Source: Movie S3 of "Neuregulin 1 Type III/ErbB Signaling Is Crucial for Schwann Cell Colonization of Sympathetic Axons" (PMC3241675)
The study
The authors explant superior cervical ganglia (sympathetic ganglia) from mouse embryos onto collagen gels in serum-free medium with nerve growth factor (NGF, 30 ng/ml), so that axons can grow into the gel. They use time-lapse imaging, drugs and a mouse mutant to test what ErbB receptor signalling does in the migration, proliferation and survival of Schwann cells along sympathetic axons.

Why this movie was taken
It is the control, with NGF only, for a matching movie of an explant also given an ErbB inhibitor from the day of plating. The explant is from an E16.5 embryo, probably wild-type NMRI (strain not stated for this movie). Single greyscale panel, apparently transmitted light; no fluorescent marker is mentioned. Imaging starts at day 2 in vitro and lasts about 2 days, one frame every 10 min (254 frames, about 42 h). Scale bar 100 µm. No clock is printed, and the position of the ganglion relative to the field is not stated.

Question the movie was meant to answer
With NGF alone, what do the axons and any cells associated with them do over about two days, and do cells change position along the axons?

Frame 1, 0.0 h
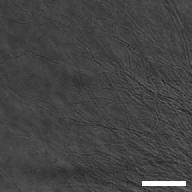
Sympathetic neurons of the superior cervical ganglion have already sent axons into the collagen after two days with NGF. NGF acts through TrkA to keep these neurons alive and drive axon extension, standing in for the NGF normally supplied by target tissues. The axons adhere to one another in bundles, seen here as thick, roughly parallel strands that branch and cross. These strands are densest on one side of the field and thin into sparse, fine processes on the other, so the ganglion probably lies beyond the dense side and the fine processes are the more distal part of the outgrowth.

The other partners are glia. In embryonic nerves, immature Schwann cells leave the ganglion and migrate along axons, which provide both a track and signals; axonal neuregulin-1, acting on glial ErbB2/ErbB3, is the best-known of these. This culture keeps ErbB signalling intact and so sets the baseline for the inhibitor movie.

No Schwann cell can be identified with confidence yet. Some thickened, dark stretches along the bundles could be elongated cells, but crossing or tightly packed axons would look the same in unlabelled transmitted light. Movement along a bundle would help separate the two.

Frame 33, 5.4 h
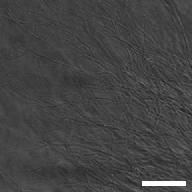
The sympathetic neurons keep extending axons under NGF, and the outgrowth fills in at its distal side. Fine processes become more numerous and more continuous over these five hours in territory that was sparse, running roughly in line with the existing outgrowth. The build-up is gradual, as expected if growth cones advance by actin-driven protrusion while microtubules extend the shaft behind them. Later axons probably follow pioneers already in the gel, thickening faint tracks into visible strands. No growth cone can be followed here, so a slight focus change may account for part of the gain.

Several older bundles hold their course, indicating stable adhesion between axons and to the collagen. Nearer the presumed ganglion, the weave becomes denser, and one prominent thick strand gradually becomes less distinct among its neighbours. Axons rearranging between bundles, or a cell leaving that stretch, could explain this. No cell body can be tracked along an axon, so Schwann cell migration remains unshown.

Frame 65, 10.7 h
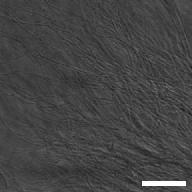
A broad body now moves outward along the axons in the proximal outgrowth, the first good candidate for a migrating Schwann cell. From about 8.5 h a tapered thickening, several micrometres wide with a pointed distal tip, advances along a curving bundle, covering about 55 µm by 10.7 h, near 25 µm/h. In the same explant assay, Schwann cells are known to leave the ganglion and migrate along sympathetic axons [PMC3445819]. A bipolar glial cell using axons as its track, its leading process pulling the body after it, would look like this. Identity stays provisional, because no nucleus is visible and a fold travelling along an axon fascicle could look similar.

A second moving trace advances about 20 µm on another proximal bundle after 9.5 h, so the first is probably not an isolated case. A thickening next to the first one sharpens but stays in place, so an attached cell or a tight fascicle may sit beside a moving one.

The neurons continue to fill the distal territory, where faint processes have become longer, more continuous strands. No comparable broad body travels there yet, as expected if glia follow axons that arrived first.

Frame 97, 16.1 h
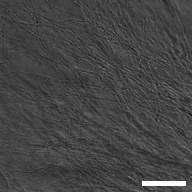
The presumed Schwann cell continues outward and then turns back. The broad body on the curved bundle advances a further 35 µm or so, ending about 90 µm from where it was at 8.5 h, and halts near 12.6 h. It then returns about 40 µm toward the ganglion by 16.1 h, at roughly 12 µm/h, and lies as a long, smooth thickening on a straighter bundle. A cell that can pause and reverse fits a motile glial cell better than axon growth, which would carry a structure only outward. It probably lost traction at its leading end and contracted back onto its rear adhesions, although recoil of an axon fascicle under tension is not excluded.

A second body on a neighbouring proximal bundle moves outward about 65 µm between 10.7 and 14.5 h without reversing, so outward travel is not confined to one bundle.

In the sparse distal territory, axons or their branches form a crossing from about 12 h, with one strand running steeply across the prevailing direction and lengthening by 16.1 h. They have probably left their bundles to explore the collagen, while an older strand nearby stays in place.

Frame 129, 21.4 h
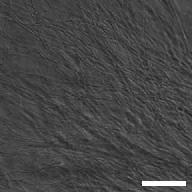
The presumed Schwann cell that had turned back now changes shape while creeping outward again. It lies along its bundle as a long, smooth thickening at 16.1 h, is compact and curved by 17.9–18.8 h, draws out at 19.6 h, and appears as two short, parallel ridges by 21.4 h. Over these five hours it regains roughly 40 µm, about 7 µm/h, much slower than its first advance. A cell retracting and re-extending its processes through actomyosin contraction while its adhesions turn over could do this. The paired ridges are no evidence of division, since no rounded mitotic cell is seen, and splitting of the fascicle remains possible.

Other bodies move on nearby proximal bundles, more often outward than back toward the ganglion. Farther distally, tapered thickenings now lie parallel to the axons, and one trace in the middle of the outgrowth begins to advance after 20 h. Cells are therefore probably spreading beyond the proximal bundles, although most distal thickenings have no traceable route.

The distal crossing persists. Its steep strand runs on into a clear oblique strand, so these axons have probably adhered where they meet, while the upper arm stays separate.

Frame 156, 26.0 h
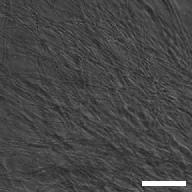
Presumed Schwann cells now move outward on many axon bundles, in the middle and distal outgrowth as well as near the ganglion. Two traces on neighbouring bundles in the middle of the outgrowth each advance about 45 µm between 23 and 26 h, near 15 µm/h. In the distal territory, another advances about 35 µm from 22.5 h and reaches the oblique strand of the former crossing. Broad bodies lie on that strand by 24–26 h and hide part of it, so its broken look probably reflects cells settling on it rather than axons separating. Almost all movement along the axons is outward, as expected if glia from the ganglion colonise tracks laid down earlier. Axons added to the same bundles could contribute, because growth cones also advance outward.

Near the ganglion, a tapered profile at the proximal edge lengthens from 23.8 h and stands out as two oblique ridges tens of micrometres long by 26.0 h, perhaps a leading process being pushed out. The paired ridges noted at 21.4 h draw out into longer, thinner lines with little travel.

The bundles hold their course, so the axon scaffold stays stable under the moving bodies.

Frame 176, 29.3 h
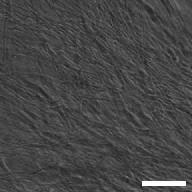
Outward migration of presumed Schwann cells continues along the axons while some cells stay put. One trace in the middle of the outgrowth advances about 45 µm more by 28.0 h, for nearly 90 µm since 23 h. A second, on another bundle, covers about 60 µm between 26 and 29 h, near 20 µm/h. A third starts from the proximal side at about 28 h. No comparable run toward the ganglion is seen, so the population has a net outward direction even though single cells can retreat.

The profile at the proximal edge is one that shortens. Its ridges weaken by 26.5–27.1 h, its tip pulls back roughly 20 µm, leaves a compact spot around 28 h, and is lost by about 29 h. A cell could have retracted its leading process, as migrating glia elsewhere alternate extension and retraction, or left focus.

Two spindle-shaped profiles sharpen side by side from 27.6 h and hold position to 29.3 h, and near the opposite dense flank an elongated outline with a rounded end persists from 28.1 h. These may be cells settled on bundles, although bent fascicles could look similar.

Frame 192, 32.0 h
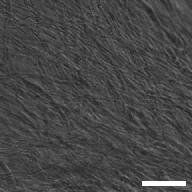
Presumed Schwann cells keep migrating outward past others that remodel in place. The body that set out from the proximal side at about 28 h advances some 55 µm between 29.3 and 32.0 h, near 20 µm/h. Several neighbouring bundles carry slower outward movement, some of it in the distal half, and no sustained inward run is seen. Contact with the axon probably provides both the track and, through neuregulin acting on ErbB2/ErbB3, part of the support, although this movie reports no signal directly.

The two neighbouring spindle-shaped profiles instead stay where they are. From about 29.8 h their long, tapered outlines give way to shorter, broader bodies, still side by side at 31.1–32.0 h. Attached cells could have shortened their processes by actomyosin contraction. Neither nuclei nor a rounding cell can be resolved, so packed fascicles remain possible and division is not shown.

On the opposite flank, the round-ended outline loses its form by about 31 h, and by 32.0 h a nearby bundle appears as a thicker, more continuous strand. A cell may have stretched along these axons, but it cannot be traced from one structure to the other.

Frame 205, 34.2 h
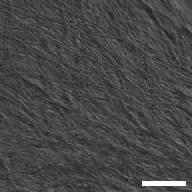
Outward movement of presumed Schwann cells now reaches well into the distal territory. One distal trace advances about 25 µm along its bundle between 32.0 and 34.2 h, near 11 µm/h. The body that was crossing the proximal outgrowth slows to a similar pace but keeps its direction. Cells elsewhere migrate in bursts, and a crowded bundle would also slow them. The axons under them hold their course, so the bodies change position while the tracks do not.

On the dense flank, the strand that had become continuous by 32.0 h widens from about 33.2 h into a wedge with finer strands beyond it, and the wedge persists to 34.2 h. Axons partly unzipping from a shared bundle would leave such a fork; in olfactory explants, zippering depends on adhesion competing with axon tension [PMC5478281]. A Schwann cell spreading at the fork is equally possible.

The two spindle-shaped profiles stay in place, and by 34.2 h long, narrow ridges have replaced their shorter outlines. This partly reverses the earlier shortening and fits attached cells re-extending along their axons, though a shifting fascicle remains possible. Division is not shown.

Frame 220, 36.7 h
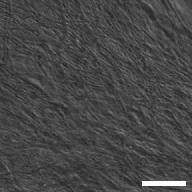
Presumed Schwann cells travel outward on several bundles at once, from the proximal to the distal outgrowth. One trace advances about 40 µm, two others about 30 µm each, and the body that started near the ganglion at 28 h reaches the middle of the outgrowth by 36.0 h, about 120 µm in eight hours. Such a long run at about 15 µm/h is difficult to explain by a fascicle bending in place. It fits a cell moving along axons, though a late growth cone cannot be excluded without a label.

Other candidates stay anchored. On the flank opposite the forked strand, a broad, tapered profile stays at the same point on its bundle and only becomes slightly more compact, so migrating and attached cells probably coexist. A ridge about 60 µm long breaks into shorter, broader segments from about 35.5 h, perhaps as cells shorten their processes or axons separate within a bundle; the segments are not evidence of division.

The fork keeps its wedge until about 36.3 h and then becomes less crisp, so the spreading of axons, or of a cell on them, is probably reversible.

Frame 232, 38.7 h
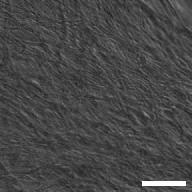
Presumed Schwann cells continue outward on bundles across the field while others settle. Two traces in the middle of the outgrowth each advance about 50 µm in two hours, near 25 µm/h and among the fastest seen, and a distal one adds about 30 µm. Fast and slow runs at the same time suggest that each cell sets its own pace on its axons, perhaps by how often its adhesions release.

Beside the shortened segments described at 36.7 h, a compact, tapered profile about 20 µm long becomes distinct by 37.7 h and stays in place to 38.7 h, while an older ridge next to it thins. A Schwann cell pulling in its processes and thickening around its nucleus would look like this. No approach along the axons can be followed at that spot, so a cell rising into focus or a bent fascicle remains possible, and no rounded cell precedes it, so division is not shown.

The broad profile on its bundle elsewhere holds position for another two hours while its outline shortens, as an attached cell would if it retracted its ends. The axons keep their overall course.

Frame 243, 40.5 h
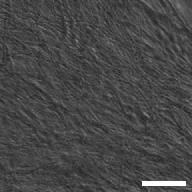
Moving and anchored cells probably share the axons. In the middle of the outgrowth, one trace advances about 35 µm between 39.0 and 40.5 h, near 25 µm/h, and another about 25 µm between 38.7 and 40.5 h, both outward along the bundles. No sustained run toward the ganglion is seen in these two hours.

The compact profile that appeared by 37.7 h behaves instead like a cell attached to its axons. It stays distinct to 40.5 h and shifts by no more than about 5 µm, making a passing fold less likely. A Schwann cell holding its adhesions while its body stays thickened would fit. Its older neighbouring ridge weakens further, perhaps a process being withdrawn or axons separating. No rounded or dividing cell is seen.

From about 39.9 h, fine, straight strands become visible beside the compact profile, so axons there have probably regrouped or come under tension. On the opposite flank, the broad profile loses its compact shape by 39.0–39.4 h, and a thinner, longer strand occupies its bundle by 40.5 h. An attached cell could have stretched along the axons or begun to move, but a relaxing fascicle is as plausible.

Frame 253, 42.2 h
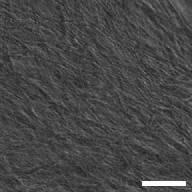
Presumed Schwann cells are still moving outward near the end of the recording. The fastest trace in the middle of the outgrowth advances about 35 µm from 40.5 h to 41.8 h, for roughly 75 µm since 39.0 h, near 26 µm/h. The bundles it follows hold their direction.

The compact profile judged anchored fades over about 30 min after 40.5 h and does not return. The neighbouring strands stay sharp, so a whole-field focus change does not explain the loss. The cell may have flattened along its axons or moved to another depth; if it was instead a fold in a fascicle, the fold has relaxed. Nearer the ganglion, a textured patch about 20 µm wide, present from about 40 h where fine strands diverge, stays to the end. A cell spreading at the fork or axons separating from a bundle could produce it.

Over 42 h, NGF-supported axons maintain a dense network with stable overall alignment, and bodies that are probably Schwann cells move along it, mostly outward. Division cannot be identified. Without a label, the identity of each moving body remains an inference.

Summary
Sympathetic neurons of the explanted ganglion, kept alive by NGF acting through TrkA, send axons into collagen, where they adhere into bundles. At 0.0 h, distinct bundles fill the side presumed nearest the ganglion and sparse processes lie distally. Axons fill much of the distal territory by 16.1 h, probably by growth cone advance and later axons following pioneers. A distal crossing of fine strands forms from about 12 h and persists for more than ten hours, partly covered by broad bodies from 24–26 h.

Broad, tapered bodies then move along these axons. The first clear one advances about 90 µm from 8.5 to 12.6 h, retreats about 40 µm by 16.1 h, then creeps outward again. From about 22 h similar outward runs of 30–120 µm, mostly at 10–25 µm/h, occur on many bundles, in the distal half too. Others stay in place and shorten or lengthen. These bodies are probably Schwann cells, which migrate along sympathetic axons in this assay [PMC3445819]; late growth cones and travelling folds in fascicles may contribute.

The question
Yes, things change position along the axons, and they are probably Schwann cells. With NGF alone, axons persist, fill the sparse territory and keep their alignment, while bodies move along them with a strong outward bias: about 70 sustained outward stretches can be followed at 12 µm/h or more, against about 12 toward the ganglion. These are stretches of movement, not counted cells. The intervals 8.5–16 h, 23–28 h and 28–36 h show it best. In a companion movie, S100-GFP-labelled glia are spindles lying along axons and spread outward, which supports the identity. In the inhibitor movie, similarly fast outward stretches are roughly a tenth as frequent and broad bodies fewer. One explant of each, with different starting density and some drift, makes this suggestive only. Division and survival cannot be judged here, so fewer moving cells could reflect less migration, proliferation or survival.

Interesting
1. Migration is outward for the population but reversible for one cell (8.5–16 h). Leading processes may lose adhesion and contract. Confidence is high for the movement, moderate for its being a cell. A Sox10 reporter with labelled nuclei and axons would settle this.

2. Moving bodies appear first on proximal bundles and in the distal half only from about 22 h, after axons are there. Glia may need established axons, or numbers may have to build up near the ganglion first. Confidence is moderate, because image contrast also rises with time. Tracking labelled glia while blocking proliferation late would separate these.

3. Some spindle-shaped profiles shorten and re-extend at one site (29.3–34.2 h) while others pass along neighbouring bundles. Attached and motile states may coexist, set by adhesion turnover. Confidence is low to moderate. Labelled membranes, with myosin II inhibition, would show whether these are cells and whether contraction drives the change.

